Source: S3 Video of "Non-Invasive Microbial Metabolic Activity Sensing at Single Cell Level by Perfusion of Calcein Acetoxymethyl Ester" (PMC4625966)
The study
The authors grow wild-type Corynebacterium glutamicum as single-layer microcolonies in 1 µm high microfluidic chambers at 30 °C. They perfuse calcein acetoxymethyl ester (CAM), which intracellular esterases convert to violet-fluorescent calcein; the cells' calcein signal reflects both this conversion and export of the dye.

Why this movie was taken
It is part of the antibiotic test. A colony in complex medium (BHI) first grows without drug, is then perfused for one hour with 10 µg/mL ampicillin (inhibits cell wall synthesis), then returned to drug-free BHI, labelled "BHI (recovery phase)". One chamber is shown in a single panel. Cells are dark in phase contrast (100x objective); calcein fluorescence should also be shown according to the caption, but how it is displayed is not clear from the first and last frames. The printed clock runs from 0.0 to 8.3 h; the stated standard imaging interval is 8 min. Scale bar 10 µm. The drug is identified from the caption and file order.

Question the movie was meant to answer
Do growth, cell shape and calcein fluorescence of individual cells and their descendants change during and after short ampicillin exposure, and if so how?

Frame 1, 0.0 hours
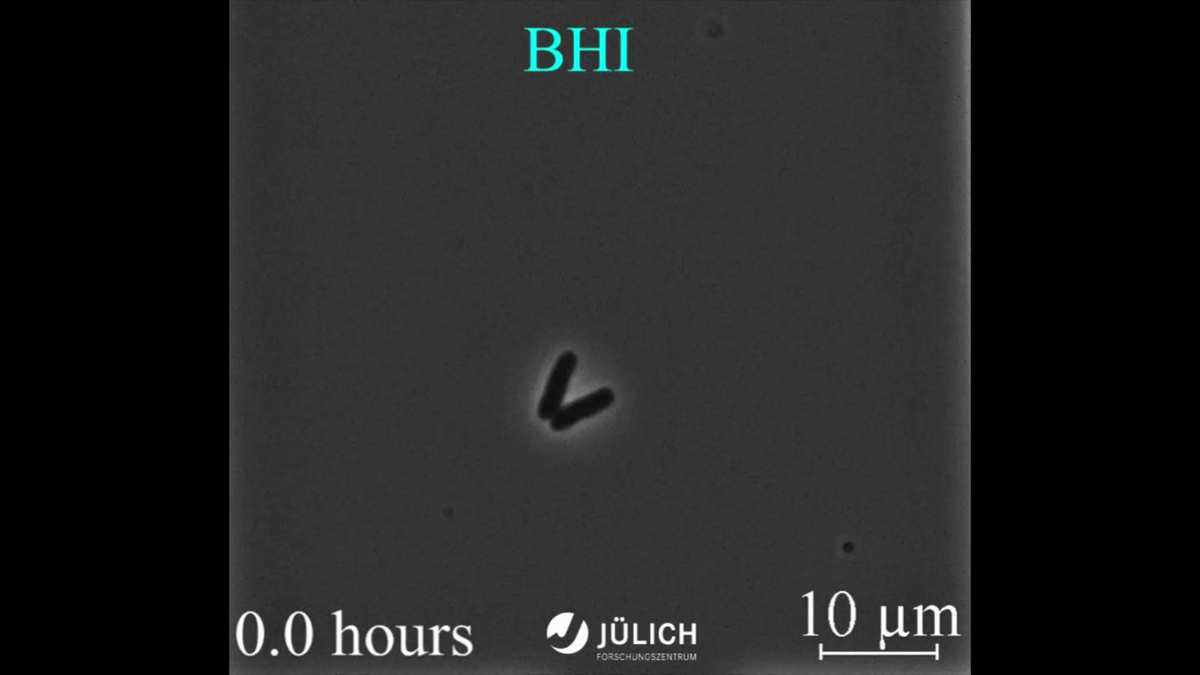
Two Corynebacterium glutamicum rods, probably sisters from a recent division, are founding this colony in drug-free BHI. They meet end to end in a V, the usual result of "snapping" division in this genus: the daughters stay hinged by the outer envelope after the septum splits. Each rod is straight, smooth and about 5 to 6 µm long, with uniformly dark cytoplasm and no bulge or lysis, so both look intact. A single frame cannot show that they are growing.

From other work, these bacteria elongate by inserting peptidoglycan at their poles, where DivIVA organises the synthesis machinery, and build a septum at mid-cell. Arabinogalactan and a mycolic acid layer cover this wall. Ampicillin acylates the penicillin-binding proteins that crosslink peptidoglycan, so the coming one-hour pulse should strike hardest at growing poles and septa, while metabolism may continue for a time.

Calcein offers a separate readout: CAM enters cells, esterases release the fluorescent dye, and export removes it. A brighter cell could therefore have more esterase activity, greater CAM entry or weaker export, while a damaged cell could leak dye. No calcein signal is evident in either founder, which would fit efficient export, low conversion or simply a fluorescence channel not displayed here.

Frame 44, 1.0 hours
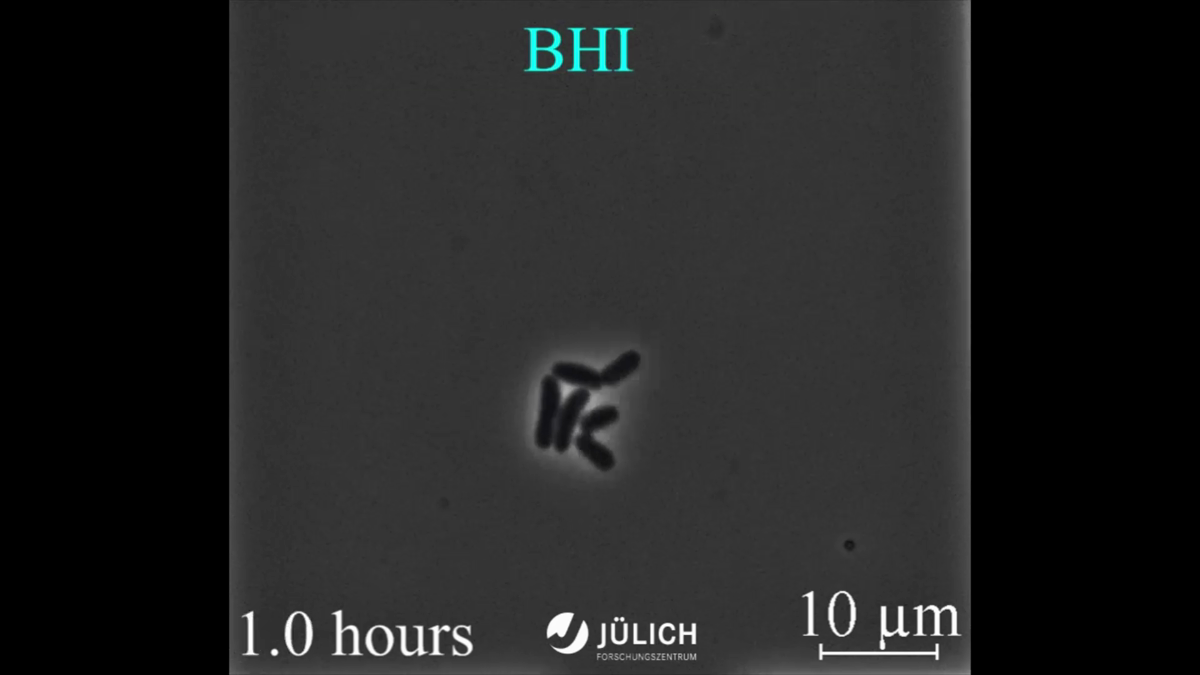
The colony is growing and dividing in drug-free BHI, going from two cells to six within an hour. One founder splits by 0.2 h and the other by 0.3 h. All four daughters then lengthen, and by 1.0 h one daughter of each founder has divided again while its sister remains whole. The founders were therefore late in their cycle: cell number triples, but summed cell length only about doubles (roughly 12 to 28 µm), implying a doubling time near one hour.

Each division leaves daughters at a sharp angle, supporting the snapping reading. In other work on this species the daughters separate within about 10 ms of septation and stay joined at a hinge (PMC4999543), so the swing always falls between successive images here.

In both pairs the sister that looked longer after birth divided first, probably because unequal septum placement gave it a head start. A faint calcein signal appears in the daughters from 0.2 h and fades again by about 0.7 h. CAM is therefore already entering and being converted before the drug, with export and growth keeping the dye low. The cells stay smooth and dark, so this is the healthy reference for the drug pulse.

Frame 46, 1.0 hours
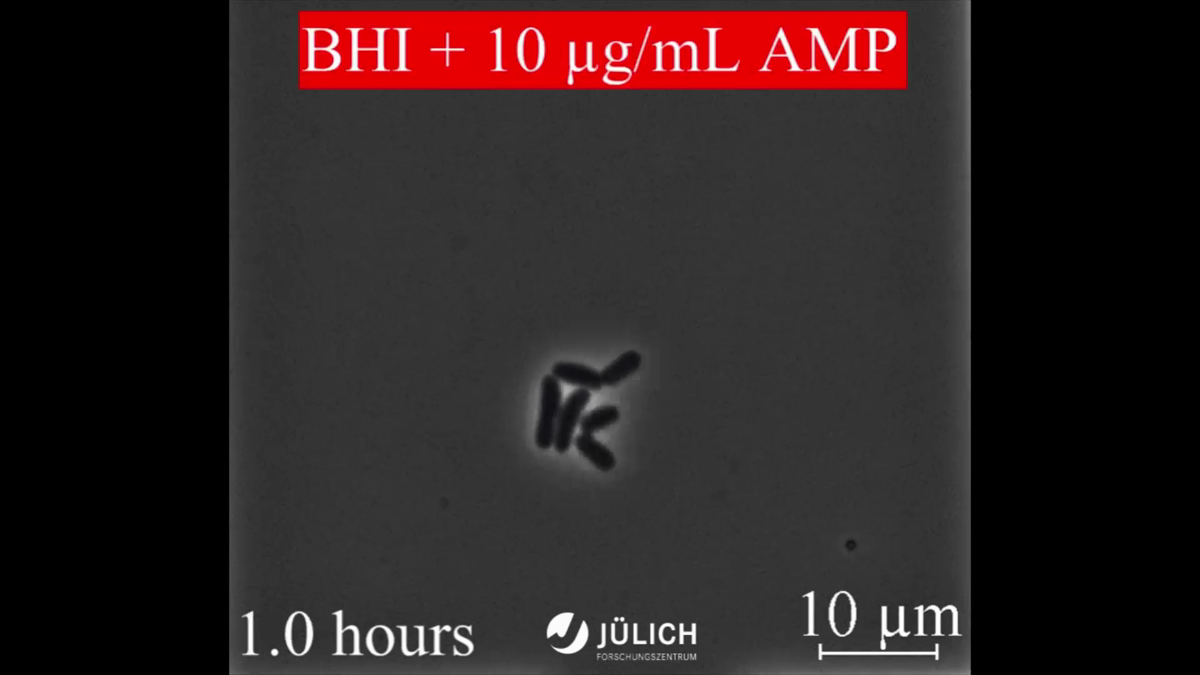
The six cells have not visibly responded yet: ampicillin perfusion is marked as starting within the same clock reading, and every rod keeps its length, smooth outline and dark cytoplasm. That is expected, because β-lactams act through growth. The drug must cross the mycolic acid layer and acylate penicillin-binding proteins, and weakness appears only as new, poorly crosslinked wall is added, while the older wall still bears turgor.

The cells meet the drug at different cycle stages. The two undivided cells, one from each founder and lying side by side at roughly 5.5 to 6 µm, are probably close to division and may soon depend on septal wall synthesis. The four recently separated daughters, about 3 to 4.5 µm long, should for now rely mainly on polar elongation. If the drug affects these sites differently, the two groups could diverge in shape or survival. Calcein is now barely detectable, so changes in esterase activity or export cannot yet be judged.

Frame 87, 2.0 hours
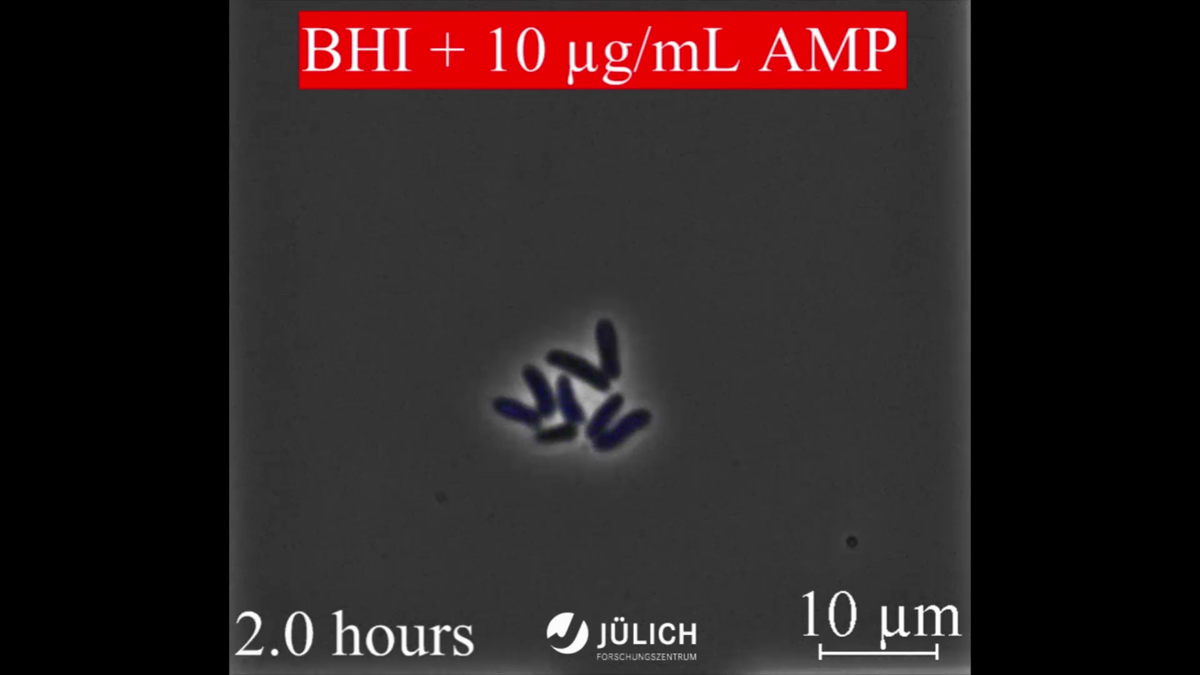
Ampicillin has arrested the colony without lysing it. The two long undivided cells, one from each founder, still snap apart by 1.2 h, giving eight cells; their septa were probably nearly complete before the drug acted. Elongation continues close to its pre-drug pace until about 1.3 h, then nearly stops, with no further division. Summed length rises only from about 27 to 36 µm, where the pre-drug rate predicted about 55. This lag fits penicillin-binding proteins being progressively acylated, and the absence of bulges suggests cells stop adding wall before it fails.

Calcein, only faint before the drug, rises weakly at 1.3 to 1.4 h and clearly in every cell at 1.6 h. Esterases remain active; retention probably rises through weaker export, a leakier envelope admitting more CAM, or lost dilution by growth. Drug-free BHI colonies in this study also change label over hours, so the drug is not the only possible cause.

By 2.0 h cells differ: the shortest, labelled until 1.7 h, has lost nearly all its signal by 1.8 h and looks about a sixth narrower, while its sister keeps its dye. Losing dye and width together suggests a damaged membrane and falling turgor, although restored export is not excluded.

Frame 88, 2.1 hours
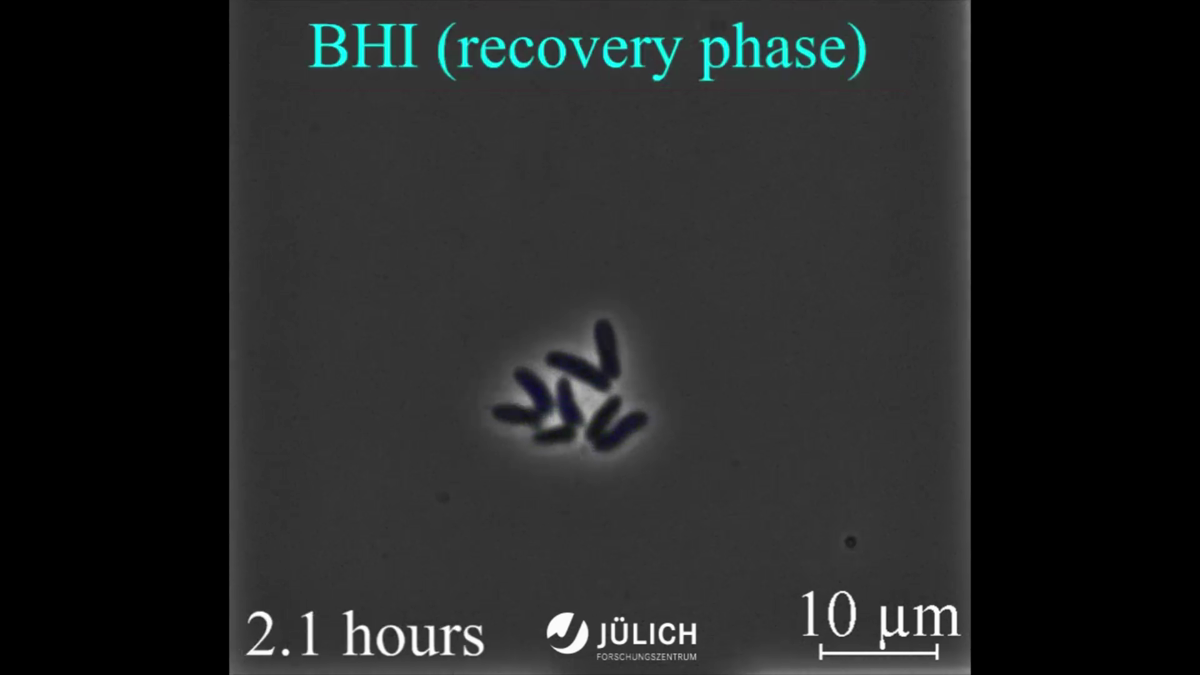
The eight cells remain arrested as ampicillin is washed out: none has visibly lengthened, divided, bulged or lysed within these few minutes. An immediate restart would be surprising, because β-lactams bind penicillin-binding proteins covalently. Removing free drug stops new acylation, but wall synthesis must probably wait for fresh enzymes or slow release of the bound drug. The dark, intact rods show that the older wall still holds turgor, though not which cells can recover.

Calcein is weaker in several cells, most clearly the outermost cell of the leftmost pair, which also gains a faint tail at its outer pole, and one arm of the pair at the opposite side, while their sisters keep some. Renewed export, lower CAM conversion or leakage could each cause this. The oblique cell of the upper pair, however, looks slightly brighter than before. Since signals shift both ways over one interval, loss of dye alone is weak evidence for membrane damage; the shortest cell's narrowing remains the stronger hint.

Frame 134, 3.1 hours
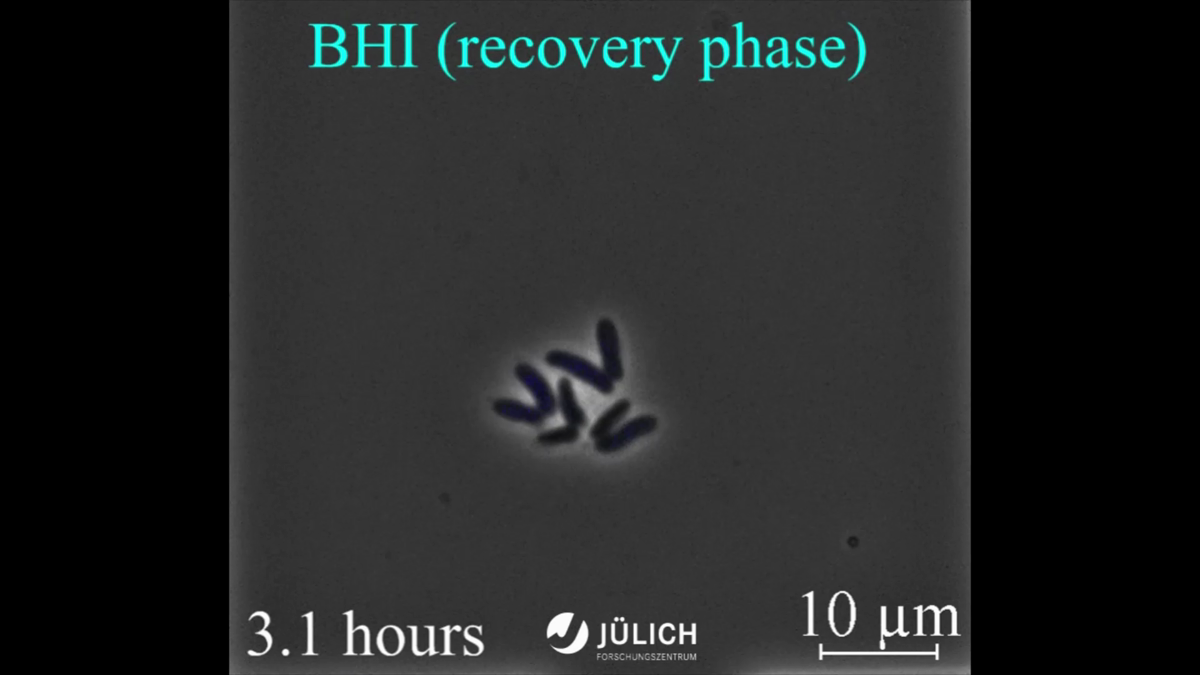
Some cells begin to elongate again, very slowly, in the first drug-free hour, and the eight are diverging. The inner cell of the leftmost pair gains about 0.5 µm, and the labelled flank arm and the oblique upper cell a few tenths, roughly 5 to 10% where the pre-drug rate would have doubled them. None divides or bulges. Wall synthesis has therefore probably resumed at a low level, as expected if active penicillin-binding proteins are being replaced gradually.

The upright central cell, sister of the shortest cell, brightens with calcein at 2.3 h while most others are dim, then loses most of the signal by 2.7 h and keeps only a trace, without changing length or width. Its sister stays empty and narrow throughout, as does the other arm of the flank pair, which has also shortened slightly; lost cytoplasm is plausible in these two. The central cell's brief peak fits a passing change in CAM entry or export better than failure of its membrane.

The other five cells relabel at least partly by 2.7 to 2.9 h, so they still convert and retain calcein. Three of them are the clearest elongators, but metabolic activity alone does not show they can divide.

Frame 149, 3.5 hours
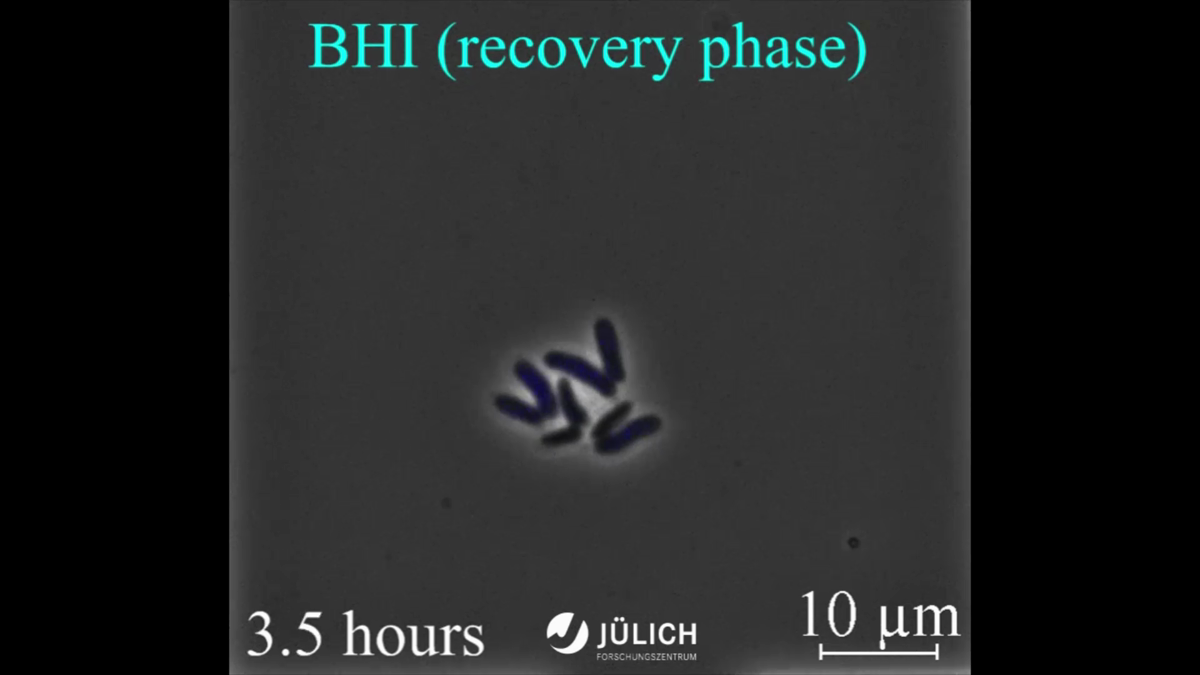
Five cells are lengthening slowly and keep their calcein, so regrowth is spreading well below the pre-drug pace. The inner cell of the leftmost pair grows from about 4.8 to 5.3 µm, the oblique upper cell from 5.9 to 6.4, and the labelled flank arm and the upright arm of the upper pair by a few tenths. At the pre-drug rate, cells should have lengthened by roughly 30%, but these gain 5 to 10%; the outer cell of the leftmost pair gains least. Wall synthesis probably remains limited by the supply of active penicillin-binding proteins.

Calcein rises most in the inner left cell and the oblique upper cell, which are also the fastest elongators. Esterases therefore still work, dye stays inside, and this slow growth does not yet dilute it; high retention probably also means that export is weak.

The shortest cell and the pale flank arm gain no signal and do not lengthen, and the pale arm keeps thinning and losing phase contrast, as expected if it is slowly losing cytoplasm. The upright central cell keeps its faint label and its size, so it belongs with neither group: intact, but not growing.

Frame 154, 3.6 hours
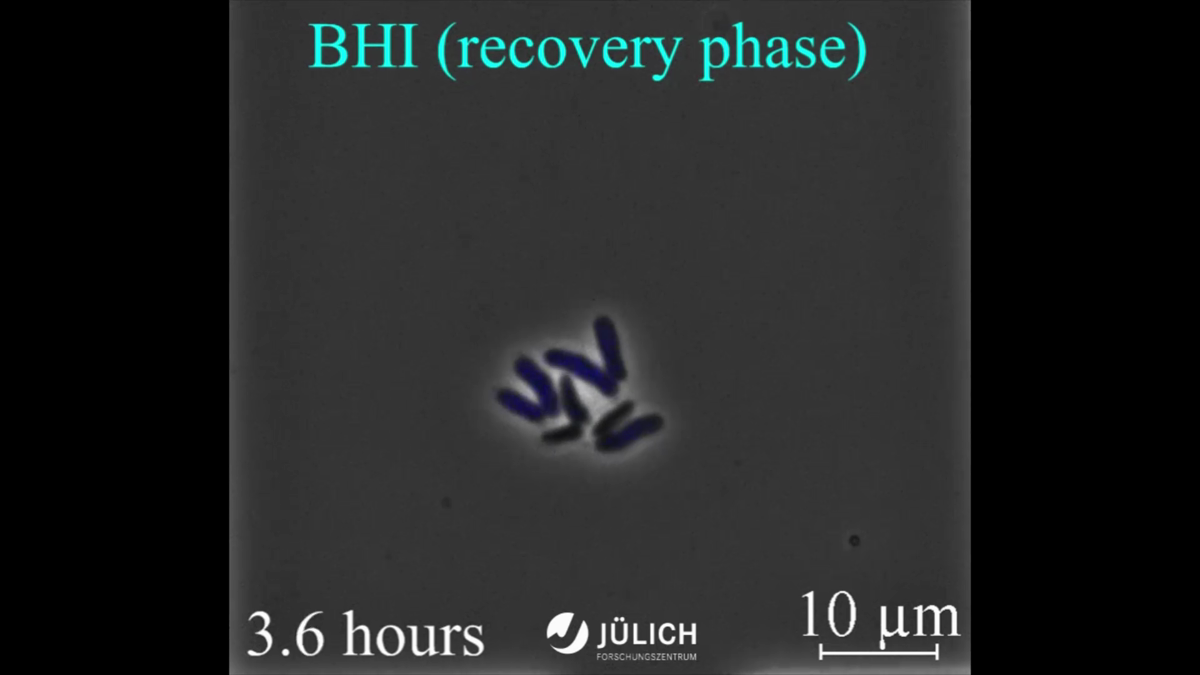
The surviving cells are still converting CAM, and calcein rises in several of them within one imaging interval while growth stays slow. The outer cell of the leftmost pair more than doubles its signal and now matches its sister, and the oblique cell of the upper pair and its upright partner also brighten clearly. The labelled arm on the opposite flank barely changes, so a uniform change in illumination is unlikely. Conversion is probably outpacing export for the moment, although greater CAM entry through a weakened envelope would look the same. Because calcein has fluctuated before, one step does not establish a trend.

The shortest cell and the pale flank arm gain no signal, and the upright central cell stays faint, so the split between retaining and depleted cells holds. The brightening outer cell had dimmed around washout, which shows that loss of dye can be reversible and need not mean membrane failure.

No cell divides, and the change in length within one step is slight: the inner left cell and the oblique upper cell each gain about 0.2 µm, continuing their slow regrowth.

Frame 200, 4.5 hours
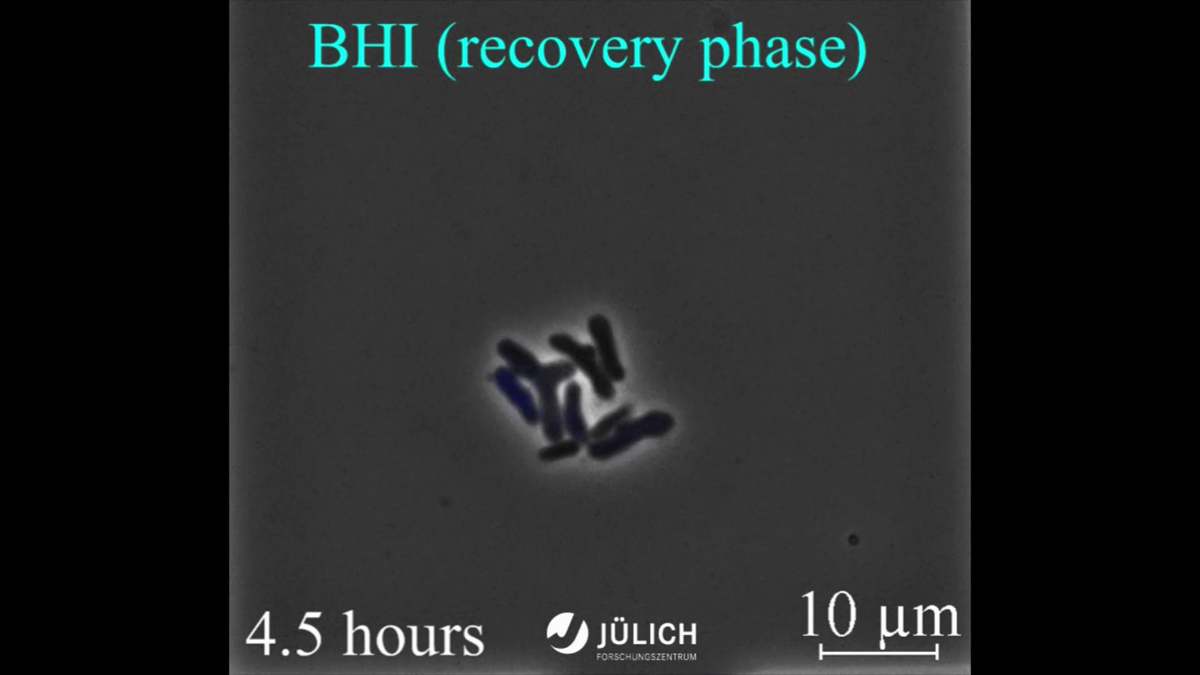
Growth has accelerated about two hours after washout, but in only some cells and with faulty geometry. The inner cell of the leftmost pair swells toward its outer end by 3.9 h and, from about 4.0 to 4.3 h, sends a side branch from near mid-cell, becoming Y-shaped. The labelled flank arm extends from roughly 6 to 7.5 µm with a swollen outer end. Fresh penicillin-binding proteins have probably restored wall synthesis; a stalled septum site, where DivIVA gathers in dividing cells (PMC8872289), may have become an ectopic growth pole.

Both regrowing cells dim, fitting dilution and renewed export. The outer sister of the branched cell stays brightest and gains only about a micrometre, while the thin tail at its outer pole enlarges, possibly extruded material. The upright central cell relabels and from about 4.2 h lengthens from 3.8 to nearly 5 µm, so its earlier loss of dye was not permanent membrane failure.

The upper pair goes the other way. Its oblique cell lengthens and raises a side bump by 3.9 h, then both arms stop at about 4.0 h as their calcein falls almost to nothing, while staying dark in phase. Their regrowth seems to abort, perhaps at a misplaced or weak wall patch. The shortest cell remains inert, and the pale flank arm becomes thinner still.

